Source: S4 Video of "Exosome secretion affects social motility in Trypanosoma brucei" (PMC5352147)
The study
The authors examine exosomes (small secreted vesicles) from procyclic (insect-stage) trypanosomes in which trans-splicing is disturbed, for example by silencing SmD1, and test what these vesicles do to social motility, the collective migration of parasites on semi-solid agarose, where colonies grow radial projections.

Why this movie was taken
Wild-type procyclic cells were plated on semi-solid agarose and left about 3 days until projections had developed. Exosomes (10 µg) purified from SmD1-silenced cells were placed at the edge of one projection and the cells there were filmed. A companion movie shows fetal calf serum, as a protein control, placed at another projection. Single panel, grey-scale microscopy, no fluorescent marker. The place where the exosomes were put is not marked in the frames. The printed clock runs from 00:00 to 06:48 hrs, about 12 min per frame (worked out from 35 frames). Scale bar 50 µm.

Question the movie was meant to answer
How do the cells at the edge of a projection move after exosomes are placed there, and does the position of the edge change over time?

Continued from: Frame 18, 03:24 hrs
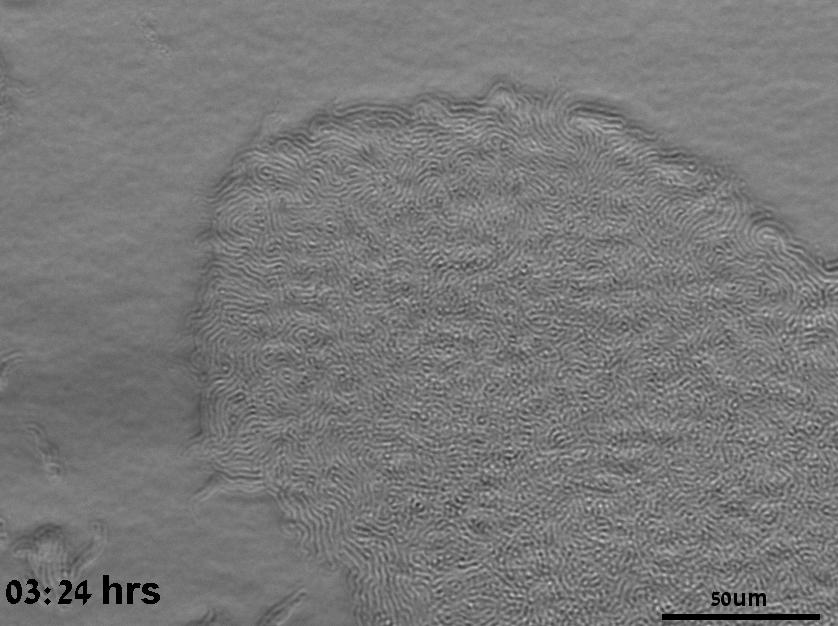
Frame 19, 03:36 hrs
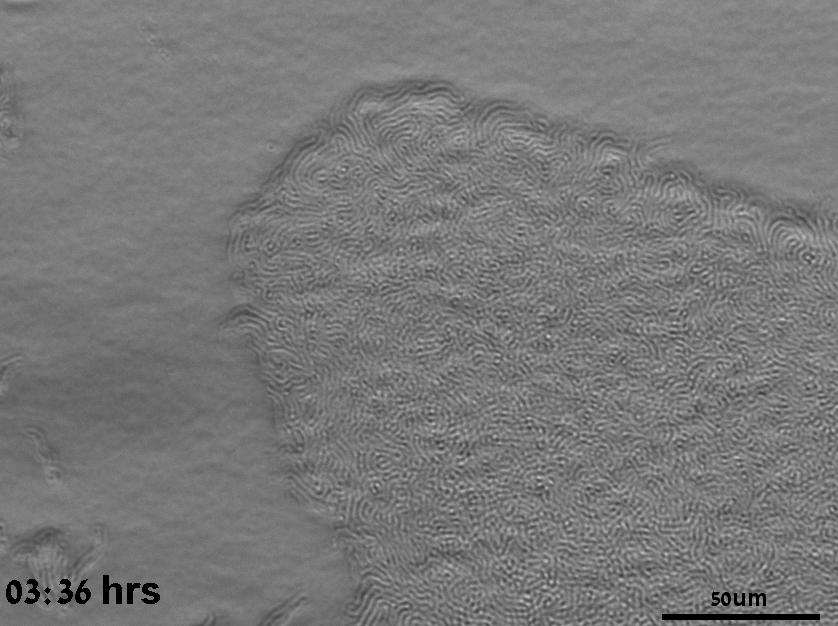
The projection is pulling in its head again, now along the whole side facing the chain. In 12 min the squared lobe that had just pushed out on the inner flank is lost: the border falls back about 25–30 µm there, about 10–15 µm above it and 9–10 µm at the head's upper shoulder. Almost no cells are left behind, and the interior stays packed, so a connected crowd has withdrawn. One bundle lags, bent outward like a hook at the receding rim, perhaps held by the agarose or still swimming outward.

The crowd regains little ground elsewhere. A rounded cap advances about 6 µm at the head's top, with cells looped beneath its edge, and only the outer border closest to the base gains, by up to about 17 µm; the stretch between them loses up to 10 µm. Together the gains cover only about 15% of the ground lost, so most of the cells have packed closer or moved back out of view. The chain remnant does not move.

The inner flank's readvance, which I counted against wider repulsion, did not last. Withdrawal from the chain side now spans four intervals, strengthening the case for a repellent there, although drainage toward the colony would look similar.

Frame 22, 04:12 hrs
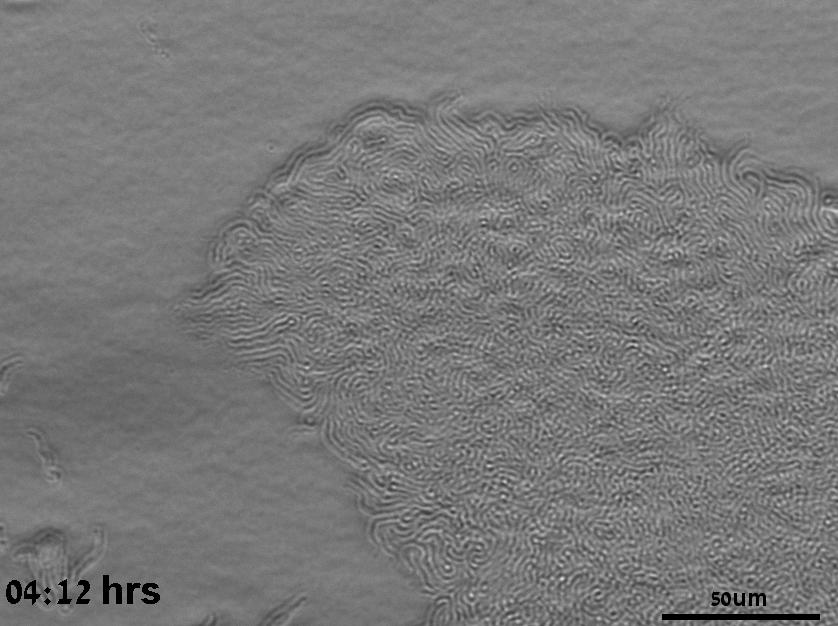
The projection keeps throwing out lobes and taking them back, while its lower inner flank steadily withdraws. By 03:48 cells push the head's top out about 15 µm as its inner shoulder falls back roughly 20 µm. By 04:00 a second lobe surges 25-30 µm from the outer border, its cells aligned across the rim. By 04:12 both have lost about 17 µm, leaving small tufts pointing outward.

Parasites meanwhile stream toward the chain side, advancing 13-15 µm per interval from near the hooked bundle. They form a pointed corner of parallel files, suggesting that the cells there were still pressing outward. Just below, the flank retreats about 20 µm overall, mostly after 03:48, while the outer border nearer the base gains about 10 µm. The chain remnants stay put.

This new corner weakens my case for repulsion along the whole chain side. A repellent could still act on the lower flank, but cells feeding the corner and outer border would also empty it.

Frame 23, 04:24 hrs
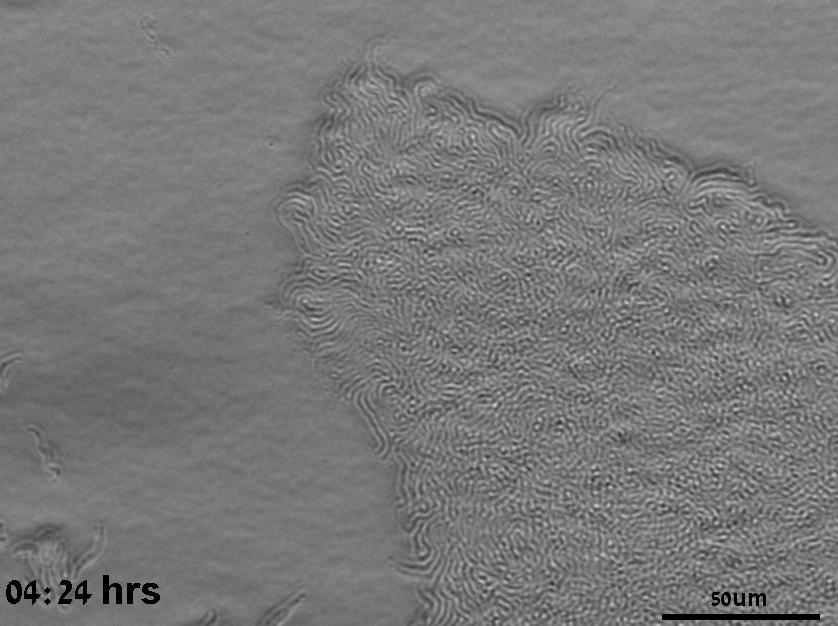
The projection is pulling back from the whole chain side, again with gains elsewhere far too small to balance the loss: they cover only about a sixth of it. In 12 min the pointed corner falls back about 30 µm, the shoulder above it about 20–25 µm and the flank below about 10–20 µm, tapering toward the base. The crowd leaves almost no cells behind. At the blunted corner, parasites still form curved parallel files with thin strands reaching outward, so outward alignment does not predict advance. This agrees with tracked colonies, where cells at the rim face outward while they pause there, however fast the edge is moving (PMC7987620).

The head's top pushes out about 12 µm into a narrow peak with a tuft at its tip, while most of the outer border nearer the base retreats, by up to about 15 µm. The missing cells have probably packed more tightly or flowed back out of view. The chain remnant stays put.

The corner that I counted against repulsion along the chain side proved short-lived. A broad withdrawal fits a repellent there better, although retreat on the outer side too could mean that cells or liquid are draining toward the colony.

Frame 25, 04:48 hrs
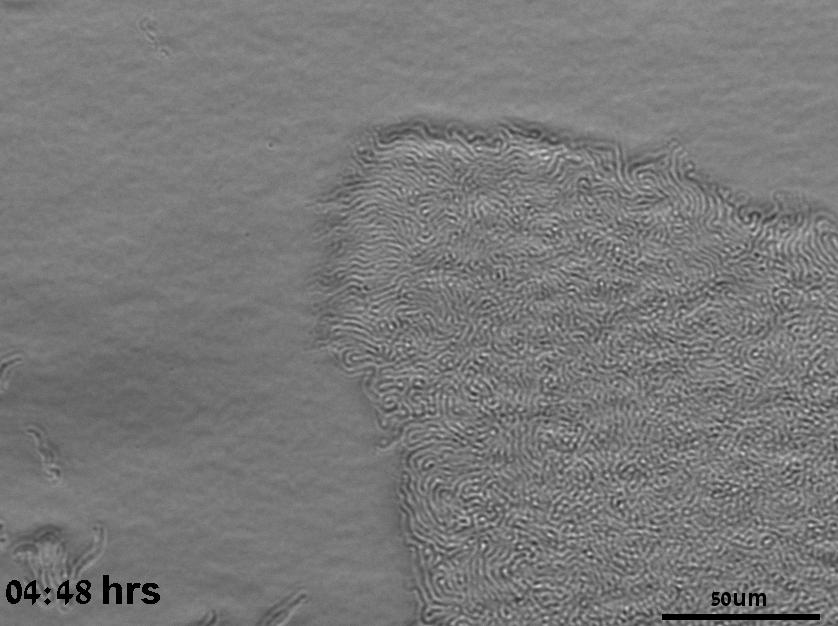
The projection keeps withdrawing its head, this time from the tip first and then from the chain side. By 04:36 the peak that had just formed is gone, its corner having fallen back about 14 µm, while a short-lived bump rises beside it. The cells facing the chain meanwhile hold their ground and even out the notch between two lobes. By 04:48 the bump is lost too, and the whole chain-facing side of the head retreats about 10 µm, leaving a squared end roughly 10-20 µm behind its earlier top.

Almost no cells are left behind. Along the chain-facing rim, parasites lie in parallel files across the border with a soft fringe of tips, probably flagella or cell ends. They could be swimming inward or being drawn back with the film. The lower flank barely changes, and only the basal outer border regains about 5 µm.

Loss on both faces of the head strengthens the case for repulsion there, but drainage toward the colony would look similar. The chain remnants still do not move.

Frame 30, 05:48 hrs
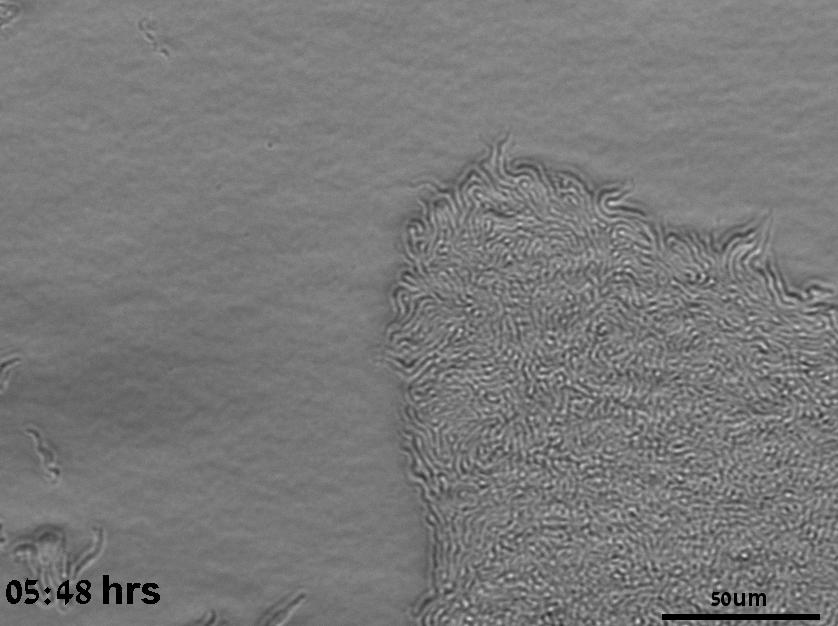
The projection makes its largest withdrawal so far, then settles into restless shape changes around a new, set-back border. Until 05:00 the chain-facing side of the head still bulges about 7–11 µm, while its top falls back about 10–20 µm. By 05:12 that side has retreated about 30–35 µm and the outer border nearer the base about 25 µm, leaving almost no cells behind. In those 12 min the crowd gives up about 3,500 µm² and regains only about 400. Only the basal chain-side flank swells, by about 15 µm, and it soon withdraws.

After that, lobes come and go along the edge, and the area covered hardly changes. The mid-flank advances and retreats by about 10–14 µm, an outer lobe collapses to a pointed tuft, and a new dome rises about 15 µm at the top.

Simultaneous loss on both sides suggests cells packed more tightly or drained toward the colony, not merely crossed over. The lack of lasting recovery on the chain-facing side fits sustained repulsion, but a shrinking liquid film could also hold the edge back. The chain remnant still does not move.

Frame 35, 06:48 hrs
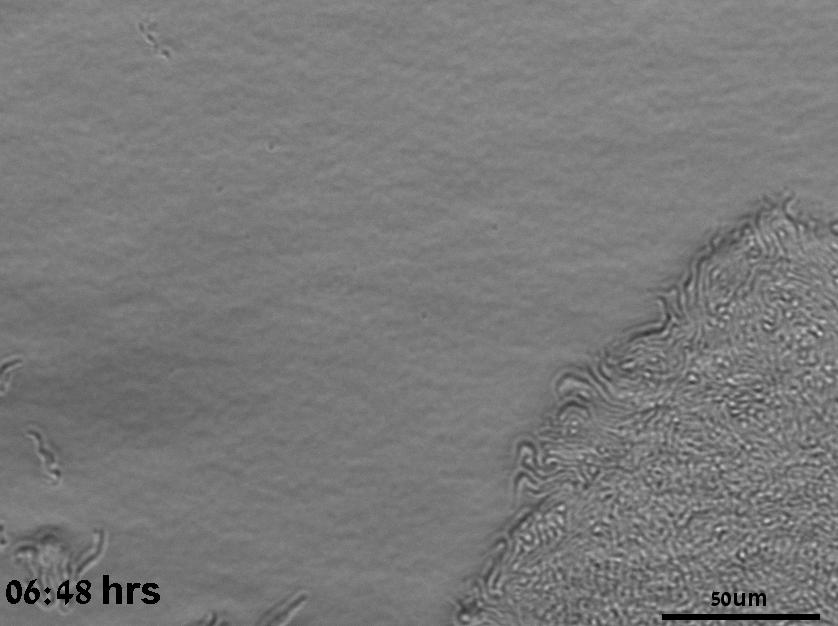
The projection gives up its head altogether, the longest run of net loss in the movie. By 06:00 its top drops about 20–28 µm while the chain-facing mid-flank swells about 10–15 µm. By 06:12 that whole side is lost, falling back about 20–35 µm, and by 06:24 the shoulder erodes by about another 15 µm. At 06:36 the mid-flank retreats about 30 µm; by 06:48 the shoulder above it follows by about 20 µm while the mid-flank itself slows to 5–10 µm. A long slope remains, up to about 75 µm behind the 05:48 border, with the base 15–20 µm back. The border I described as settled was only a pause.

The cells leave almost none behind, so they have withdrawn as a crowd, still looping and fanning at the rim. The outer border drops 10–17 µm by 06:24, then surges about 17 µm by 06:36, and its far end finishes about 20 µm ahead of its 05:48 position, so a uniformly shrinking film fits less well. Some cells probably turned away along the outer side, but the gains are far too small to hold them all, so others packed closer or drained toward the colony.

Lasting, one-sided retreat fits exosome repulsion from the chain side best so far, but the unmarked site leaves spontaneous redirection possible. The thin cell at the chain's old tip has not moved since the crowd left it.

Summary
Procyclic trypanosomes migrate on agarose as a crowd, probably confined to a shared liquid film whose edge sets the border. From 00:00 to about 02:48 the projection spread irregularly. It sent an arm from its corner (00:12-00:48), then a broad head that absorbed most nearby outliers (01:24-02:48), although the arm's far end broke away at 02:00. The crowd's area in view rose from roughly 18,000 to 30,500 µm², where it stayed until 03:00. Throughout, lobes of roughly 10-35 µm came and went within one or a few 12-min intervals, at first with gains roughly matching losses. After 03:00 the balance tipped. The head pulled in from the chain side (03:00-03:36), and later advances there did not last. Several withdrawals (03:12, 03:36, 04:24, 05:12, 06:12) gave up about 2,700-3,500 µm² in 12 min with little regained, most sharply at 05:12, and the final area was about 10,200 µm², a third of its peak. After 06:24 the flank and then the shoulder fell back by 20-30 µm. The cells left almost none behind, so the crowd probably packed more tightly, piled up or drained toward the colony; sideways redistribution accounts for only part of the loss.

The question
The edge does change position: the cells first push outward, then withdraw from the chain side. Comparing 00:00, 02:48, 03:36 and 06:48 shows this clearly. Midway along that flank, the final border lies about 135-160 µm behind its 02:48 position and roughly 50 µm behind its start; only the far outer border ends slightly ahead. In the companion serum movie, on the same clock, the crowd grows from about 32,000 to 46,000 µm² and never loses more than about 450 µm² in an interval, so the large swings and lasting retreat are not shared by that control. In another movie of the study, a colony crosses a marked spot of heat-damaged exosomes. Both comparisons favour exosome repulsion. They do not prove it: each is one projection, the application site here is unmarked, there is no pre-treatment record, and the serum colony has a broader front without the scattered outliers. Wild-type projections can also retract unprovoked; in one companion movie the rear end of a projection draws back over hours, and other work saw tips pinch off while the cells behind retracted (PMC7987620).

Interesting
1. Outliers held their places until the crowd reached them, and most of the absorbed ones apparently left with it. Exceptions were one thin cell at the chain's old tip and a rounded clump left where a group had been engulfed. Isolated cells may lack liquid rather than motility, though some could be dead or stuck. I am moderately confident; add tiny buffer droplets to isolated cells, with and without neighbours, and track labelled cells.

2. The crowd withdrew almost without stragglers, and cells pointing outward at the rim did not reliably predict advance. In tracked colonies, too, cells pause at the rim facing outward and then turn back, and neither their speed nor their direction explains how the edge moves (PMC7987620). Film spreading or tension may control the edge more than individual heading. The pattern is clear, the mechanism uncertain. Fast imaging, a dye in the film and mixtures with flagellar-motility mutants would separate swimming from being carried.

3. Lasting retreat began only about three hours into filming. A signal might accumulate slowly, be relayed by cells or act through the cAMP and pH responses that steer other projections (PMC8807625); equally, the delay could be chance. My confidence is low. Replicate projections with labelled exosomes at a marked site, several doses, serum controls, and pH or cAMP reporters would test this.

